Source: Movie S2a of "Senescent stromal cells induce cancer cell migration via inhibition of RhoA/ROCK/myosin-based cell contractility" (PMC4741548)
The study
The authors make human fibroblasts senescent with bleomycin, collect the serum-free medium conditioned by them, put it on cultured T47D human breast cancer cells, and examine cell shape, movement and the cytoskeleton.

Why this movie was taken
It is part of the description of microtubule dynamics in T47D cells exposed to this medium; it shows a cell of the round class, and companion movies show cells of another shape. The cell was transfected with EB1-EGFP (green), a protein that tracks the plus ends of microtubules; moving bright spots or short streaks ("comets") report growing microtubule ends. It was exposed to conditioned medium for 24 h, then imaged live by confocal microscopy with a 60x oil objective. Single panel, one frame per second for about 3 min; printed clock 00:00 to 02:55 (min:s). No scale bar; scale not stated.

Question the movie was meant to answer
Where in a round cell are growing microtubule ends found, and in which directions do they travel?

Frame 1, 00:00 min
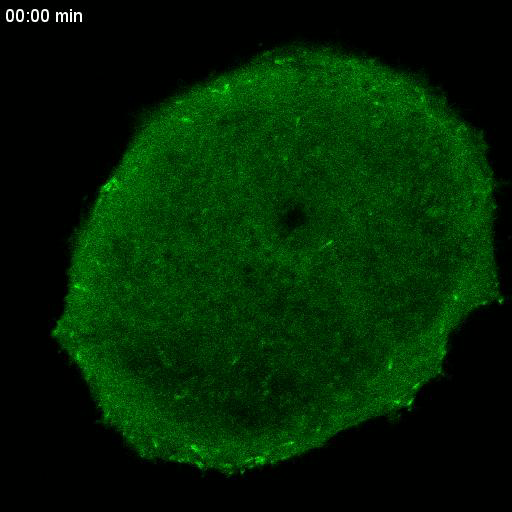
This is one T47D breast cancer cell, of epithelial origin, after 24 h in medium conditioned by senescent fibroblasts. Its microtubules are polymers of tubulin that switch between growth and shrinkage, mainly at their plus ends. EB1 recognises the recently added tubulin at a growing end and exchanges rapidly there with a soluble pool; when growth stops, the comet fades. EB1-EGFP therefore reports growing ends, leaving stable or shrinking microtubules largely unmarked. In many cells, microtubules radiate from a centrosome with plus ends outward, whereas epithelial cells often anchor many elsewhere. The movie asks which arrangement growth follows in a round cell.

At this moment the cell is broadly rounded without an obvious leading edge, its margin drawn into a few small points that are probably adhesion sites. Much of the EB1 is diffuse, probably soluble protein, and the distinct spots and streaks are sparse. Most lie in the peripheral cytoplasm, several nearly parallel to the margin, with only a few further in, including one short streak near the centre. No radial array or bright organising centre appears in this optical section, though one could lie outside it. Some irregular rim patches may be clustered ends or folded membrane. Direction of growth cannot be read from a single frame.

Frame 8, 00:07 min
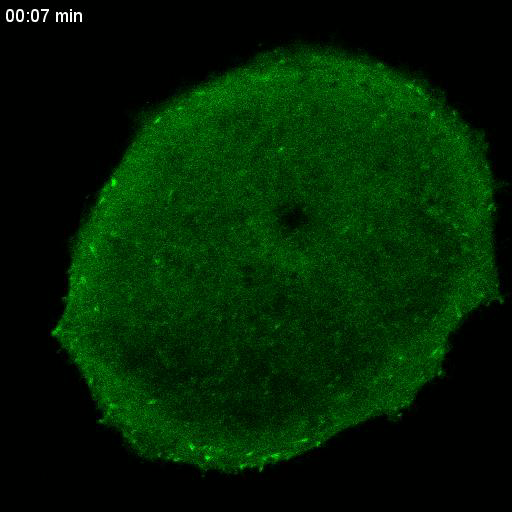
The microtubules are growing along the cell's edge in both senses, while some from the interior grow toward it. Beside the left margin, an EB1 comet advances steadily nearly parallel to the edge, and along the bottom margin another travels the opposite way around the cell, so the rim ends do not share one direction of growth. A third moves obliquely from the interior toward the lower-left periphery. The cell outline barely changes, so these movements reflect polymer growth rather than cell displacement.

Nearer the centre, growth can also be sustained: the streak there advances steadily outward for the full 7 s, though its EB1 dims. A fainter streak in the lower interior grows toward the lower left and is lost by about 00:03, because the end either stopped growing and lost EB1 or left the thin optical section. Another spot, below the centre, appears at 00:04 and has moved too little by 00:07 to show a direction. The edge-parallel paths probably belong to microtubules that bent along the cortex on reaching it, as has been proposed for growth against the cell boundary (PMC4790857), although peripheral, non-centrosomal anchoring would also fit.

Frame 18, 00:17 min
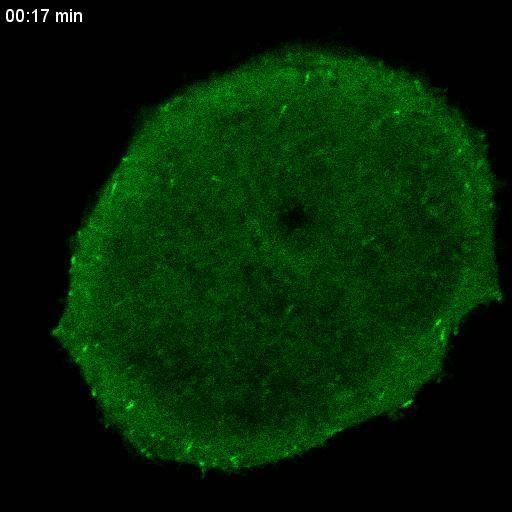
Microtubules now grow through the interior as well as around the rim, mostly outward, but not all from one centre. In the upper cell, an EB1 comet that appears partway through the interval climbs toward the top margin, one nearby heads obliquely outward, and another drifts left. The lower-left comet keeps extending toward the edge for the full 10 s, and a neighbour near the bottom grows almost straight at the margin, supporting delivery of plus ends from deeper cytoplasm to the cortex.

One end in the lower interior does the opposite: the spot first seen at 00:04 now advances steadily toward the cell centre throughout. Its minus end probably lies nearer the periphery, on a non-centrosomal or curved microtubule. A second lower-interior comet appears at 00:09, grows quickly toward the lower left, dims from about 00:13 and is lost by 00:17, through catastrophe or by leaving the optical section.

Several interior ends therefore stay visible for 5 to 10 s. The outline holds, so remodelling remains internal.

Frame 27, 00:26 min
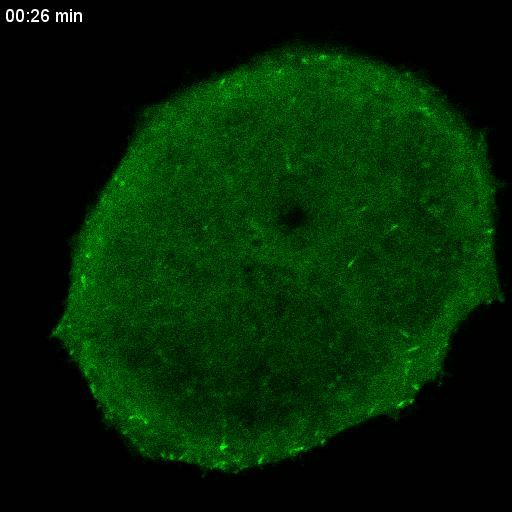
Two microtubule ends now grow apart in the right interior, so neighbouring ends there need not share a direction. The two EB1 comets, close together at 00:18, separate at similar speeds: one grows steadily toward the right periphery, the other toward the lower interior. They probably do not share an origin, because the rightward end was already faintly visible from about 00:10, approaching from nearer the centre; the other then brightened beside it. Two oppositely oriented microtubules growing past each other fit best, although local nucleation of the second cannot be excluded.

Elsewhere, plus ends keep arriving at the cortex. A pair in the upper cell reaches the top rim, and another grows nearly straight to the bottom margin. The upper-right comet advances throughout, and by 00:26 its tip tilts along the edge, modest support for bending at the cortex. The inward-growing end below the centre keeps its course until about 00:22, with its EB1 fading, and is then lost. A streak above the centre has only just appeared, so its direction is unknown.

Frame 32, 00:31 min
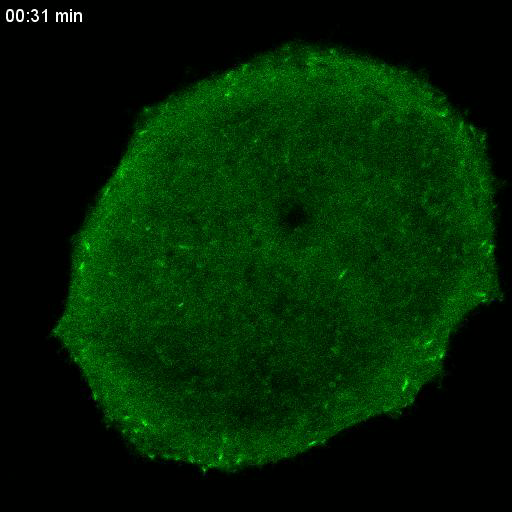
Plus ends are still converging on the cortex, and more of them now turn along it or fan out beside it. The upper-right EB1 comet barely advances at first, then runs nearly parallel to the margin, strengthening the case that growing microtubules bend there, perhaps guided by cortical resistance. On the left rim two ends advance upward, one behind the other. Near the lower-right margin, neighbouring ends diverge: one grows toward the right edge, the other toward the lower edge, so even locally growth has no single direction.

Of the pair that separated in the right interior, the lower end keeps growing steadily away, while its partner dims and is lost by about 00:29, through catastrophe or by leaving the section. Neighbouring microtubules therefore need not share one fate. The streak above the centre climbs toward the top margin at about the typical pace of interior ends, although its EB1 is weak. The outline still holds, and no organising centre has appeared.

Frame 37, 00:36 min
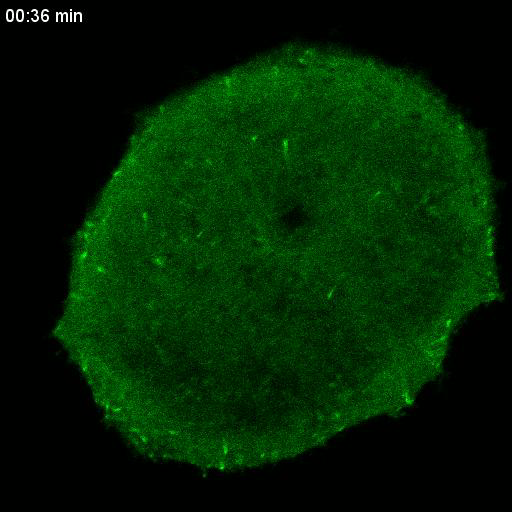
Growth in the interior is now plainly sustained, and it still runs mostly outward. The end above the centre climbs steadily toward the top margin, and its EB1 comet stretches from a spot into a streak as its advance quickens. In other cultured cells comet length rises with recent growth rate (PMC8606533), so the polymer is probably adding tubulin faster, although tilting into the section would also lengthen it. Its left neighbour barely moves, so growth rates differ locally.

In the right interior, the surviving end keeps extending toward the lower interior, while a newly visible one heads outward to the upper right. One left-interior end grows upward along the cell's side, and another approaches the left rim. Traced back, these paths share no obvious single origin.

At the cortex, ends reach the lower-right and bottom margins, while one in the upper cell slows just short of the edge but keeps its EB1, perhaps meeting resistance there.

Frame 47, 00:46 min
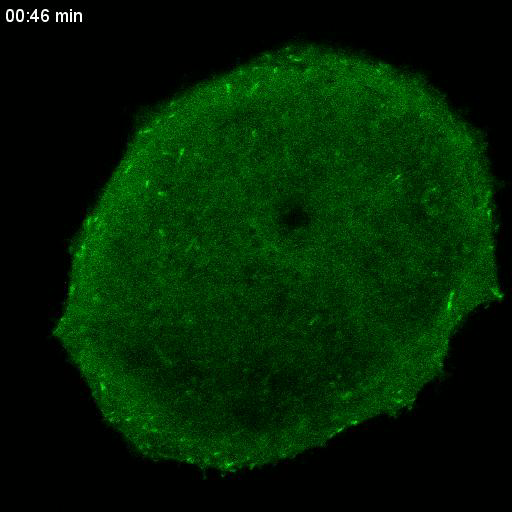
Microtubules in the left interior are now growing as a loosely parallel set, up along the cell's side rather than straight out from the centre. Three EB1 comets climb toward the upper-left cortex: one throughout, one that lingers before advancing, and one first seen at about 00:40. They may follow existing microtubules or share an origin lower in the cell. Alignment is incomplete, because a neighbour creeps toward the lower left and dims by 00:46.

The end above the centre keeps climbing at much the same pace to 00:46, but its EB1 becomes faint from about 00:40, so dimming alone need not mean that growth has stopped. Its left neighbour hardly moves. Beside the centre another end advances slowly toward the lower right, into the central region rather than away from it, a second exception to outward growth. In the right interior, two ends keep heading to the upper right and lower left.

At the concave lower-right margin, an end grows upward beside the edge, then continues inside as the margin bends away; its comet lengthens, consistent with faster growth once less constrained. Edge-parallel streaks now line the upper-left rim, and the outline holds.

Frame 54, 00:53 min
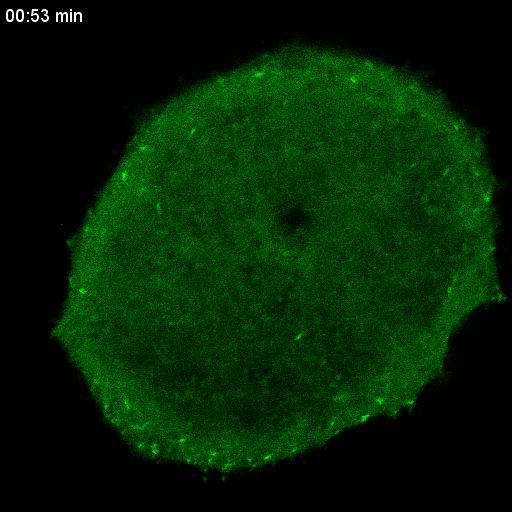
Microtubules in the left interior are now diverging, which weakens the parallel set I described. One EB1 comet keeps climbing along the upper-left side for the whole 7 s, while beside its starting point another end grows leftward to the margin, almost at right angles. Lower down the same split repeats: one end grows left at an ordinary pace, while the climber below it continues upward. Any shared track or origin therefore guides only some of them.

The longest-lived growth is in the lower interior, where the comet heading lower left, one of the pair that separated at 00:18, advances steadily and brightens into a streak. The faint end above the centre also persists, nearing the top periphery by about 00:52, and the slow end beside the centre keeps advancing through the central region. By contrast, a separate streak above the centre lasts only about 4 s, through catastrophe or focus loss.

At the upper rim, an end climbs until about 00:50, then stays near the margin with its comet tilted along it, consistent with cortical resistance. Other ends grow out to the left rim and down the lower-left edge. The comet at the concave margin dims after its run, so that growth was not sustained in view. The outline still holds.

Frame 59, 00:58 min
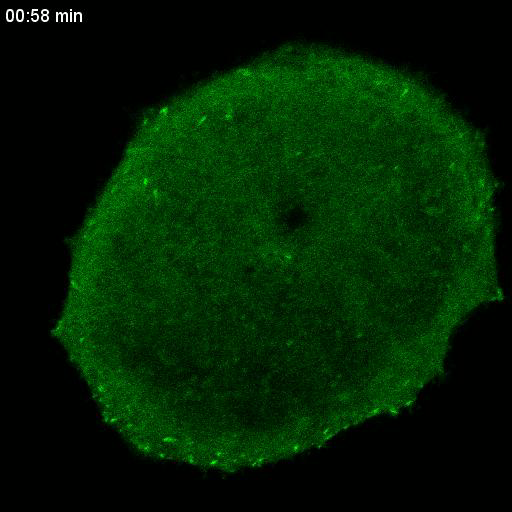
Microtubules are now growing along the cortex in both senses at once. On the lower-right margin, two neighbouring EB1 comets separate steadily for the whole 5 s, one running along the edge toward the right and the other toward the bottom. A third arrives there from deeper cytoplasm and reaches the edge. Another grows leftward along the bottom margin, and one on the top rim also runs left beside the edge. This is what bending at the cortex would produce if ends can turn either way, though oppositely oriented peripheral microtubules would also fit.

The long-lived end in the lower interior keeps heading lower left, but its streak shrinks to a faint spot after 00:55, suggesting slower growth or a path leaving the section. Two left-interior ends still climb, one curving toward the top, so part of the parallel set persists. The leftward end beside them is lost near the margin.

Just below the centre, a spot brightens by 00:57. It is probably the slow end that has been crossing the central region from the upper left, still advancing at less than the usual pace. The outline holds.

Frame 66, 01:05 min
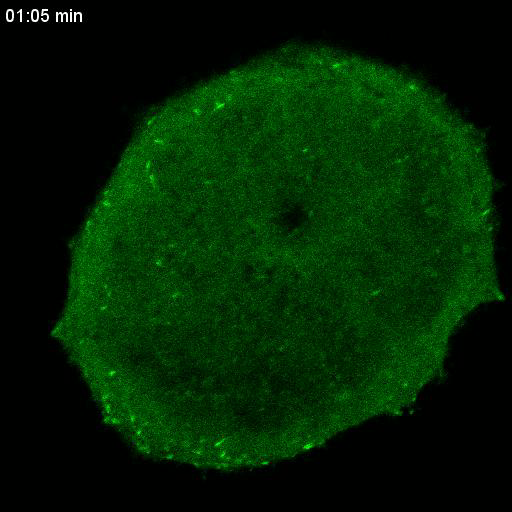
Microtubule ends now run toward the bottom of the cell from both sides. One EB1 comet travels steadily from the right along the bottom margin for the whole 7 s, while another grows down the lower-left edge. A third, visible by 01:02, lengthens into a streak as it grows obliquely out to the bottom margin, so the rim gains ends from deeper cytoplasm as well as along the cortex.

In the upper-left interior, two ends keep climbing in file at similar rates, suggesting a shared track. Beyond them another end grows left toward the rim. Near the top margin, two ends approach obliquely from opposite sides and meet at about 01:03; a comet continues beyond the meeting on each course, so they probably grow past each other. Such crossing paths again argue against one simple radial array in this section.

Deeper inside, growth is slow or faint: the spot below the centre dims while still edging toward the lower right, having now passed the centre, and the long-lived lower-interior comet becomes barely visible yet keeps its course. New left-interior spots barely move. A right-interior end creeps outward. The outline holds.

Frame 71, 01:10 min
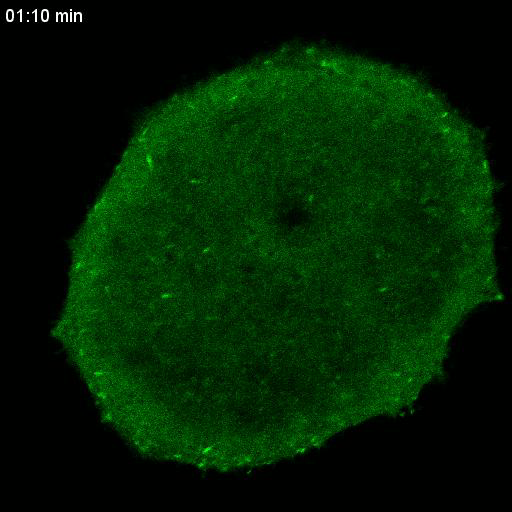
Interior microtubules are now growing persistently toward the left side of the cell. One EB1 comet in the upper-left interior and another lower down run left, roughly in parallel, for the full 5 s; the second is one of the spots I had described as barely moving. A third reaches the lower-left rim, while a right-interior end creeps the opposite way, so growth remains broadly outward.

The two ends climbing in file no longer match speed: the leader stalls and the follower closes on it until their comets form one streak by 01:09. This supports a shared track, with the leader perhaps resisted near the cortex, although two overlapping microtubules would look alike.

At the cortex, one end continues obliquely toward the top margin, another toward the bottom, and one near the left rim is lost soon after arriving, by catastrophe or focus loss. Beside the centre an end creeps upward, while a streak above it brightens, advances slightly outward and vanishes by 01:10. The outline holds.

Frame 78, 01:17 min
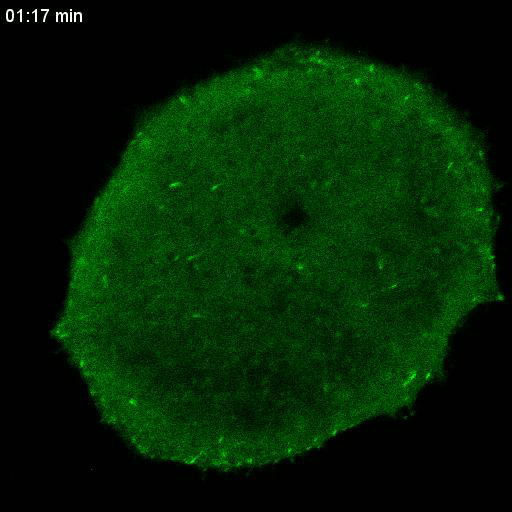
Microtubule growth is still outward on both sides of the cell, and on the left it persists along similar directions. The upper-left EB1 comet runs left at a steady rate for the full 7 s, and by 01:16 a second end is visible behind it on a roughly parallel course. Its path is offset by more than a comet's width, so a shared bundle is possible but a single shared track is not shown. Lower down, one end left of the centre continues leftward despite dimming briefly, and a newly visible one below it creeps the same way. Two right-interior ends creep right, so the two sides again grow apart.

The merged pair climbs on to the upper-left margin and fades there, consistent with growth ending at the cortex, although focus loss would look the same. One end continues obliquely toward the top rim, another slides down to the bottom margin, and a third edges slowly to the upper-left border and keeps its EB1. At the lower-right margin, two comets brighten with little clear advance, so their direction is uncertain.

The end beside the centre creeps upward, then dims from about 01:12. The outline holds.

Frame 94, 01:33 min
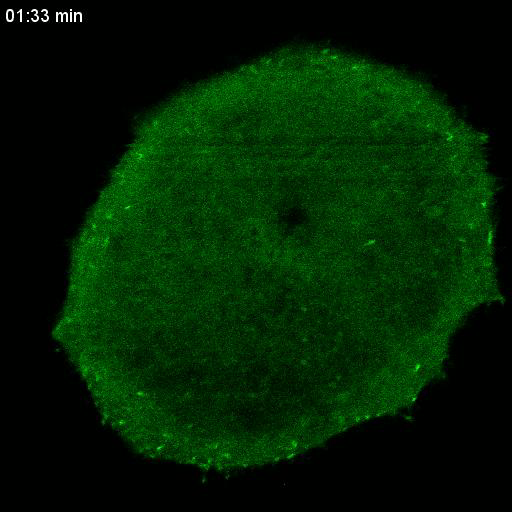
Microtubules keep growing outward on opposite sides of the cell, and a few ends sustain that growth long enough to approach the cortex. In the upper-left interior, the leading EB1 comet runs left at a nearly steady rate for the full 16 s and nears the margin. The comet behind it fades by about 01:24. The spot seen near its course at 01:28 to 01:30 is a different microtubule, because it grows the opposite way, toward the upper right, so oppositely oriented polymers cross here rather than sharing a track.

In the right interior, the two older ends creep outward and are lost by about 01:28. A new end appears nearer the centre at about 01:23 and grows steadily right as its spot brightens into a streak, so local growth is renewed as individual ends stop or leave the section. Below the centre, one end edges outward along the line that the slow central end took, then is lost. Above the centre, two or three short-lived ends climb or tilt outward toward the top.

The rim remains richest in growing ends, with edge-parallel streaks along the right margin. The outline holds; the jagged upper-right edge at 01:33 coincides with scan banding, so it need not be protrusion.

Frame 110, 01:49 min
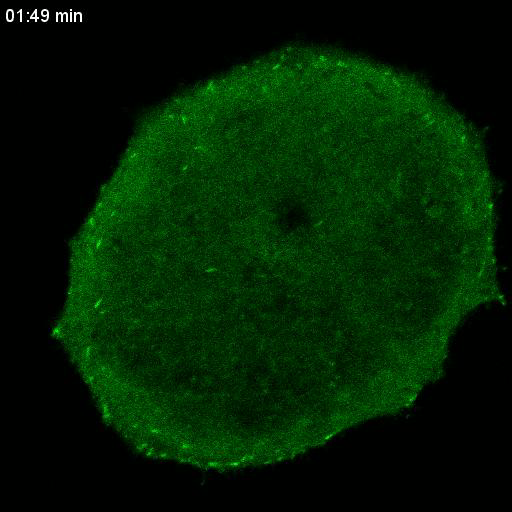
Growing microtubules at the left side of the cell now show a turn near the cortex that I had inferred. The EB1 comet that was nearing the upper-left margin keeps growing but bends downward and runs a short distance inside the edge through 01:49. Growth therefore continues after redirection, perhaps by cortical resistance or by guidance from microtubules already lining the rim. At about 01:40 it meets another end growing upward beside the same margin; a comet continues on each course, so the two probably pass. Below, two more ends grow down and outward side by side. Another slides down the lower-left edge, while one from the lower-left interior grows obliquely up toward the left rim for about 13 s. Both senses of rim travel therefore persist.

Left of the centre, two ends grow leftward on different, converging paths; the one nearer the centre is almost lost by 01:49 while the leader brightens. The right-interior end grows outward, dims and slows after about 01:38, and is lost near the end of the interval, through catastrophe or focus loss. A lower-interior end grows toward the lower right and dims by 01:49.

The outline holds, and the upper-right edge is smooth again, supporting a scan artefact at 01:33.

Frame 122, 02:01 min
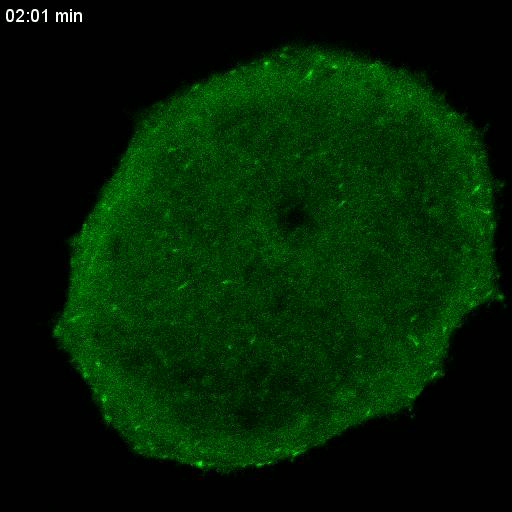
Microtubules are growing away from opposite sides of the central region at similar speeds, the clearest sign so far of outward growth beginning deep in the cell. Beside the centre, one EB1 comet advances steadily to the upper right for the full 12 s, brightening midway. Left of the centre, the older leading end keeps growing toward the lower left. From 01:54 a second comet brightens behind it and travels straight leftward, at an angle to the leader's path; it lies on the line of the dim end seen nearer the centre earlier and is probably the same microtubule. These tracks point back only loosely to the central region, so a centrosome just outside the section is possible, but scattered anchoring still fits.

Growth also continues near the cortex. An upper-left end runs left throughout, and another grows obliquely toward the pointed left margin. At the top, one end climbs to the edge after 01:55. In the lower right, an end grows outward from about 01:55, its comet lengthening into a streak. Two lower-interior spots at 02:01 have no clear direction yet. The outline holds.

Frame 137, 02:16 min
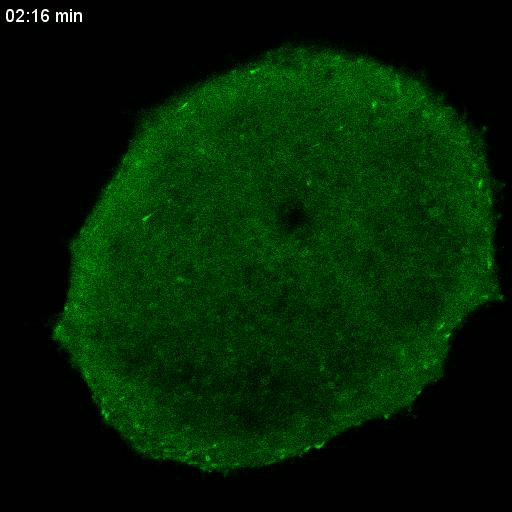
Growing microtubules now approach each other along the upper-left cortex. One EB1 comet climbs beside that margin from about 02:06 to 02:16, while another, clear from 02:14, runs left along the top edge toward it; at 02:16 they are still well apart. Between them and the left side, the upper-left interior end keeps growing outward for the full 15 s and nears the rim. Opposite senses of travel on one stretch of rim would arise if ends can turn either way at the cortex, or from oppositely anchored microtubules.

Left of the centre, the older leader dims and is lost by about 02:08, but the end behind it keeps growing straight left. Its path cuts across the leader's line at an angle of about 20 to 30 degrees, so the two follow separate microtubules, not one track. Above it, an end visible from 02:11 grows toward the lower left, its comet lengthening.

Of the two ends beside the centre, the upper climbs until about 02:08, then both are lost, through catastrophe or focus loss. Upper-right rim spots persist with little net advance. EB1 normally leaves an end that stops, so some may be folded membrane rather than stalled ends. The outline holds.

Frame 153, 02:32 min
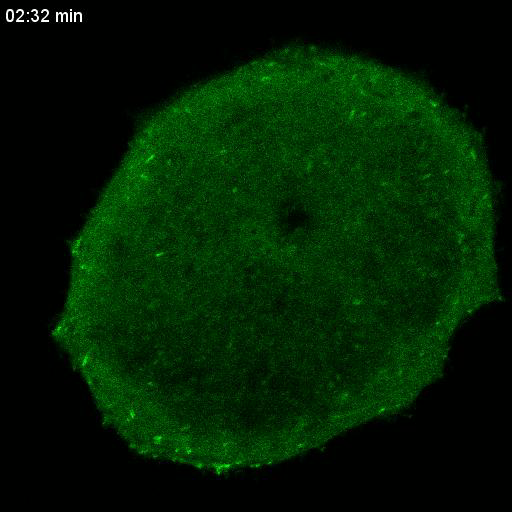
Microtubule ends deep in the cell can hold almost still and then grow steadily. The EB1 spot above the centre barely moves until about 02:24, then climbs toward the top through 02:32. EB1 normally leaves when growth stops, so this end was probably growing very slowly, or rising through the section, rather than fully arrested.

Other interior ends grow in different directions. One in the right interior grows downward, roughly parallel to the right margin, from 02:21 to 02:29, and one in the lower interior grows right from 02:27. The older end at upper left continues toward the lower left until about 02:30, while the one left of the centre is soon lost.

At the cortex, an end runs right along the lower-right margin from about 02:19 to 02:32. Another grows down to the left rim and lingers there, consistent with resistance. On the upper-left rim, the climbing end is lost by about 02:26, while the one running left toward it is still some way off, so the two never meet in view. Loss there could be catastrophe at the cortex or exit from the section. The outline holds.

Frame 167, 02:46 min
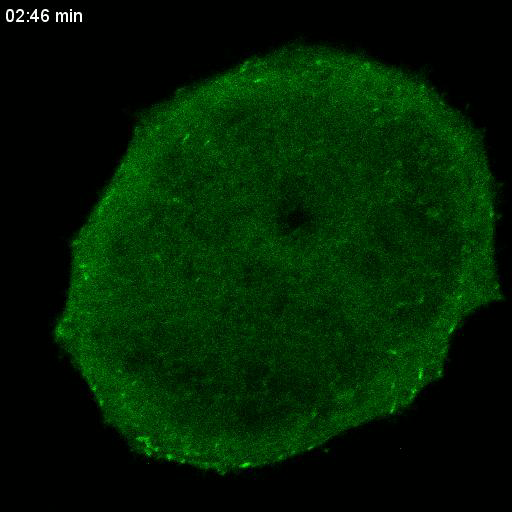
Microtubules are again growing outward from around the central region, but from staggered starting points. Just above and left of the centre, one EB1 comet climbs steadily toward the upper left from 02:32 to 02:44, then is lost. On the opposite side, an end clear by 02:39 grows right until 02:44 and also disappears. In the lower interior, the end seen earlier keeps growing right until about 02:42, and a second below it runs nearly parallel for most of the interval. These losses could be catastrophes or exits from the section. The scattered starting points fit several anchoring sites, though an organiser above or below the section, sending ends into it at different places, would also fit.

To the left, an older end creeps to the left until about 02:37, and from 02:39 another grows left and slightly upward. Nearer the upper-left rim, an end climbs obliquely toward the top margin.

The lower-right periphery gains several streaks after 02:39, at least one advancing downward to the margin, so delivery to the cortex varies locally. The outline holds.

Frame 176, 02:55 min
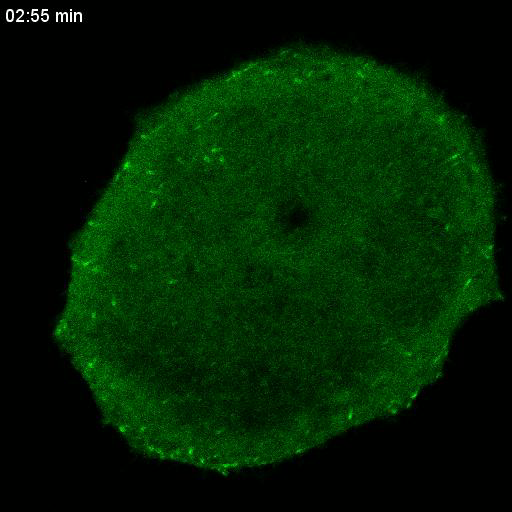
Microtubules in the upper-left cell end the movie growing at different rates on nearly the same line. The EB1 comet climbing there splits into two by about 02:50: one keeps the earlier pace, while the other pulls ahead toward the top margin about twice as fast. Two microtubules sharing a track would look like this, with a faster end overtaking, although the first end could have accelerated as a second appeared behind it. Deeper in, three or four spots appear together from about 02:52 but hardly move, probably slow ends or ends rising into the section.

To the left, the end seen growing left and slightly upward keeps its course, while a nearby one grows upward. Below them, another creeps left. On the opposite side, an end advances steadily to the right margin, and one in the lower cell grows down to the bottom edge.

Over about 3 min, growing ends therefore concentrate at the periphery. Interior growth is mostly outward, with a few inward exceptions, and rim growth runs both ways. No organising centre appears in this section, although one could lie outside it. The outline holds, so this turnover does not visibly change cell shape.

